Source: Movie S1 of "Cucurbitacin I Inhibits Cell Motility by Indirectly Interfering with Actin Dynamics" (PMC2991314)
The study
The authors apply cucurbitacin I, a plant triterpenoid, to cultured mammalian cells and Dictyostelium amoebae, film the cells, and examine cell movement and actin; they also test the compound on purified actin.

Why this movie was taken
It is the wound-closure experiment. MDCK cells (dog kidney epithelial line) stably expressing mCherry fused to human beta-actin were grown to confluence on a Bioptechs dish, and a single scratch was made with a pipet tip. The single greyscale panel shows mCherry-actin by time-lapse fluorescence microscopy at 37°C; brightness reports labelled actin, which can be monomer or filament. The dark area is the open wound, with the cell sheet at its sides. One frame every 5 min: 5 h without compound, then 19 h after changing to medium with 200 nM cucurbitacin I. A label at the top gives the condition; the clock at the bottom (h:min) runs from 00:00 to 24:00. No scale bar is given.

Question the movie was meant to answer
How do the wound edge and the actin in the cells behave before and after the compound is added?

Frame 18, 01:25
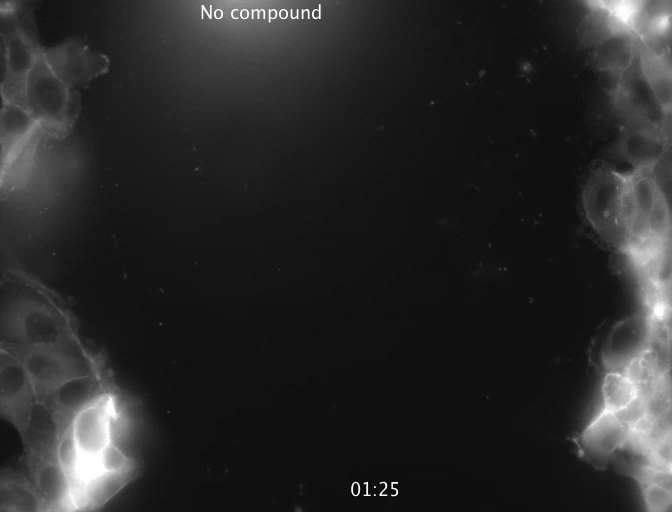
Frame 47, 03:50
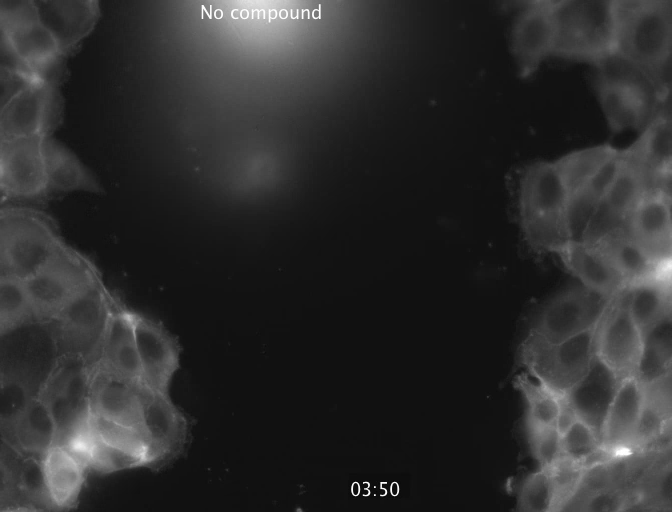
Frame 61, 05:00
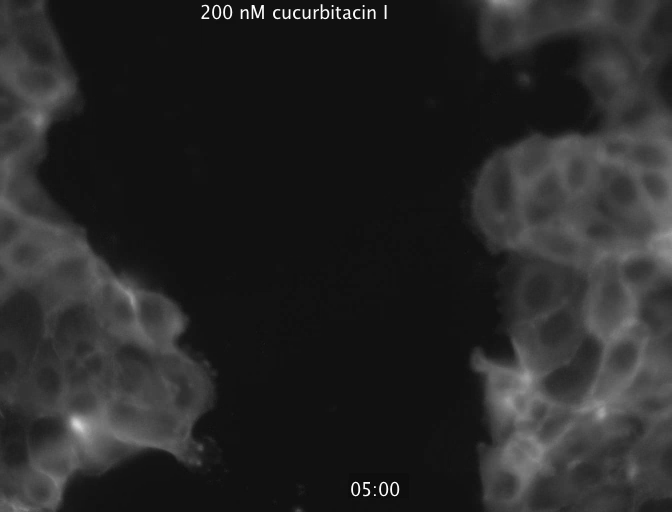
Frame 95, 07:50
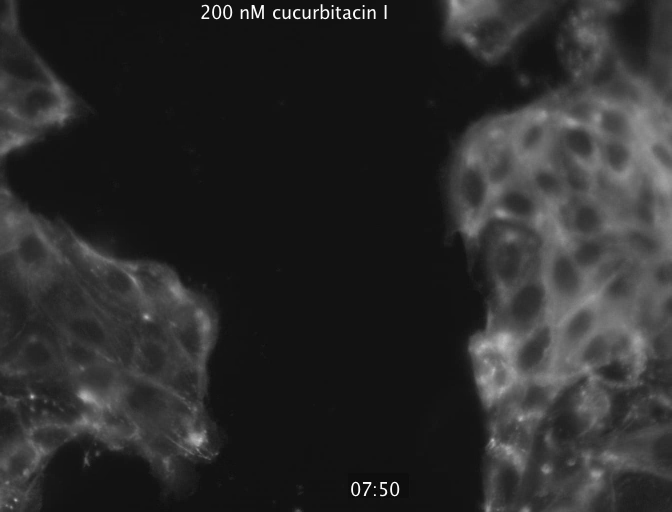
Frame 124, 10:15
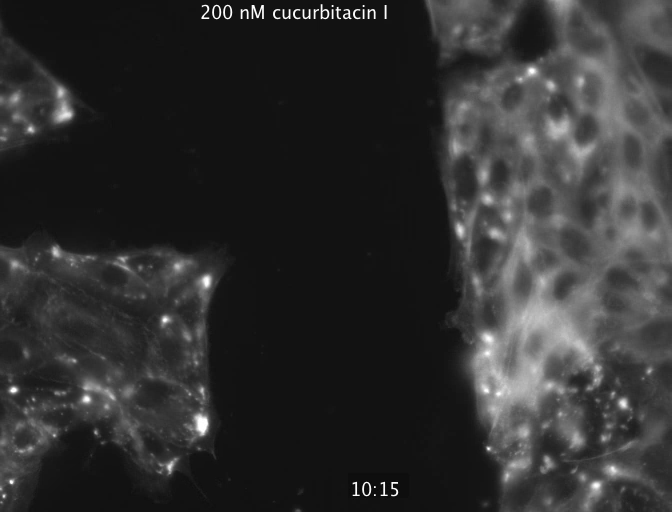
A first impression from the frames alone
Margin geometry flips from convex lobes to concave arcs held at corners. Seen: the left lobe's rounded, fringed front at 04:45 becomes an inward-curving, actin-lined arc between two points soon after the change (05:25-06:10). Similar smooth arcs later appear midway down the right margin, behind the upper right strand and under the left lobe. Inference: the balance may have shifted from protrusion to line tension between pinned adhesions, so the tissue behaves like a sheet dewetting from its substrate. Opening of the bare patch and thinning of cells into strands would then be a mechanical result, not a separate effect of the compound.

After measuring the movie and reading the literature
One bulging wound edge becomes an actin-lined hollow
After a plant compound was added, one bulging cell at the front of the left sheet turned into a hollow edge lined with actin, but bulges turned hollow at least as often before the compound, so the shape change cannot be put down to the drug or to the sheet dewetting.

The first reader saw the rounded front of the left cell sheet become a hollow, actin-lined arc soon after cucurbitacin I, and inferred that the sheet dewets under line tension.

The test that matters most came out against that. Followed with identical code over 80 minutes, bulges turned hollow in 3 of 6 to 8 of 10 cases in untreated windows and in 2 of 7 to 3 of 6 after the compound. The windows overlap and the mapping is crude where margins advance, but there is no sign of extra inversion. A mock medium change, an untreated sheet of the same age, and any myosin, adhesion or force measurement are missing and cannot be supplied.

The local event is real, in one front. One bulging cell lay 16-18 pixels outside its neighbours before the change and 10-14 inside them about an hour to two hours later, at three thresholds; edge actin rose from 0.8 to 1.4-1.6 of the interior. The defocused frames 61-62 do not create it. Of seven bulges followed through treatment, only this one became hollow with a strong actin line; one of seven untreated bulges showed a weaker version.

The wider description fails. Hollow notches and an actin-lined hollow exist in untreated frames. Shares of convex and concave margin hardly change. The lower right margin flattens in this window and hollows only hours later. The front arc is transient and its corners move.

Dewetting is the wrong picture for these frames. Covered area is flat on the left and grows on the right, though cells also enter the field. The bare patch opens later and then stops growing. Figure 2 shows early widening of wounds in all groups, DMSO included, and most at 400 nM. Line tension alone would straighten a hollow arc; a hollow also needs inward tension.

The best reading, about 55%, is ordinary margin turnover, with the compound's stop of protrusion leaving this one front a smoother, longer arc. The stall is seen; contraction and adhesion are untested. A drug-specific collapse onto an edge bundle, about 30%, resembles what CK666 does in MDCK gaps, but is not favoured by the counts.

The paper reports the stall and later uneven advance and retraction; Figure 3 shows later hollow margins without comment and skips the early arc. Figure 6 shows actin-lined flanks at time zero. Cables in hollows and lamellipodia on bulges are known in untreated MDCK wounds. No movie opened repeats the sheet. Interest is low.

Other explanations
(a) Drug-specific collapse of a protruding front onto a contractile edge bundle: about 30%. For: timing, stall, actin line; CK666, which blocks lamellipodia, gives actin bundles at convex edges and a smooth gap in MDCK. Against: no excess of inversions, 1 of 7 bulges, and the margin-wide edge/inner actin rise is not confined to hollows (both end 0.70).
(b) Dewetting in frames 58-95: about 5%. For: later bare area under the left lobe, 6,200 px at frame 99 to 16,000 at 183; wounds widen more at high doses in Figure 2. Against: frames 63-99 left covered area flat (56,670 to 56,053 px), right growing (79,218 to 93,746 px, including cells entering the field); hollows do not recede faster than bulges; the patch opens hours later and then stops. Figure 2 shows early widening in DMSO wounds too, so widening itself is not the compound's alone.
(c) Medium change, temperature or focus: about 10%. For: defocus at 61-62, no mock control. Against: sharp frames and three thresholds agree.
(d) Lost adhesive continuity (the paper's phrase): may fit the late strands, not this arc.

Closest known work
Nearest: PMC4510701 (opened), MDCK gaps and a model wound assay: untreated margins carry actomyosin cables in hollows and lamellipodia on bulges; hollows advance faster; CK666 smooths and rounds the gap. Our untreated and right-margin data show the same ordering. Differs in drug, and it has ablation, traction and controls. Left as new: only that one front in cucurbitacin I keeps such an arc.
PMC12527913 (opened): CK666 gives actin bundles at convex and concave MDCK edges; patterned gaps, no such time course in the passages read.
PMC8391736 (opened): circular invaginated actin arcs, R = lambda/sigma; single U2OS cells.
PMC3972149 (opened): cucurbitacin B actin aggregation through Galpha13/RhoA; melanoma, no sheets.
PMC4309897, PMC8786814 (abstracts in search only): gap cables over non-adherent areas; active wetting theory.

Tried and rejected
More inversions after the compound: rejected by counts, 3/6-8/10 before and 2/7-3/6 after. Actin line at every inverted bulge: 1 of 7 strong. Global curvature flip: shares unchanged. Lower right hollowing in the window: flattened. Edge actin specific to hollows: margin-wide ratio 0.56 to 0.70 at hollows, 0.68 to 0.70 at bulges. Dewetting by area: sheet still spreading. Curvature-ordered motion as a drug effect: present before. First arc-depth measure was confused by the lower tongue, replaced. Right-upper depths before frame 111 include a tissue gap and glow, not used. Duplicate frames: none. A bulge at (73,529) gave edge ratios up to 6 from an adjacent object and was not relied on.

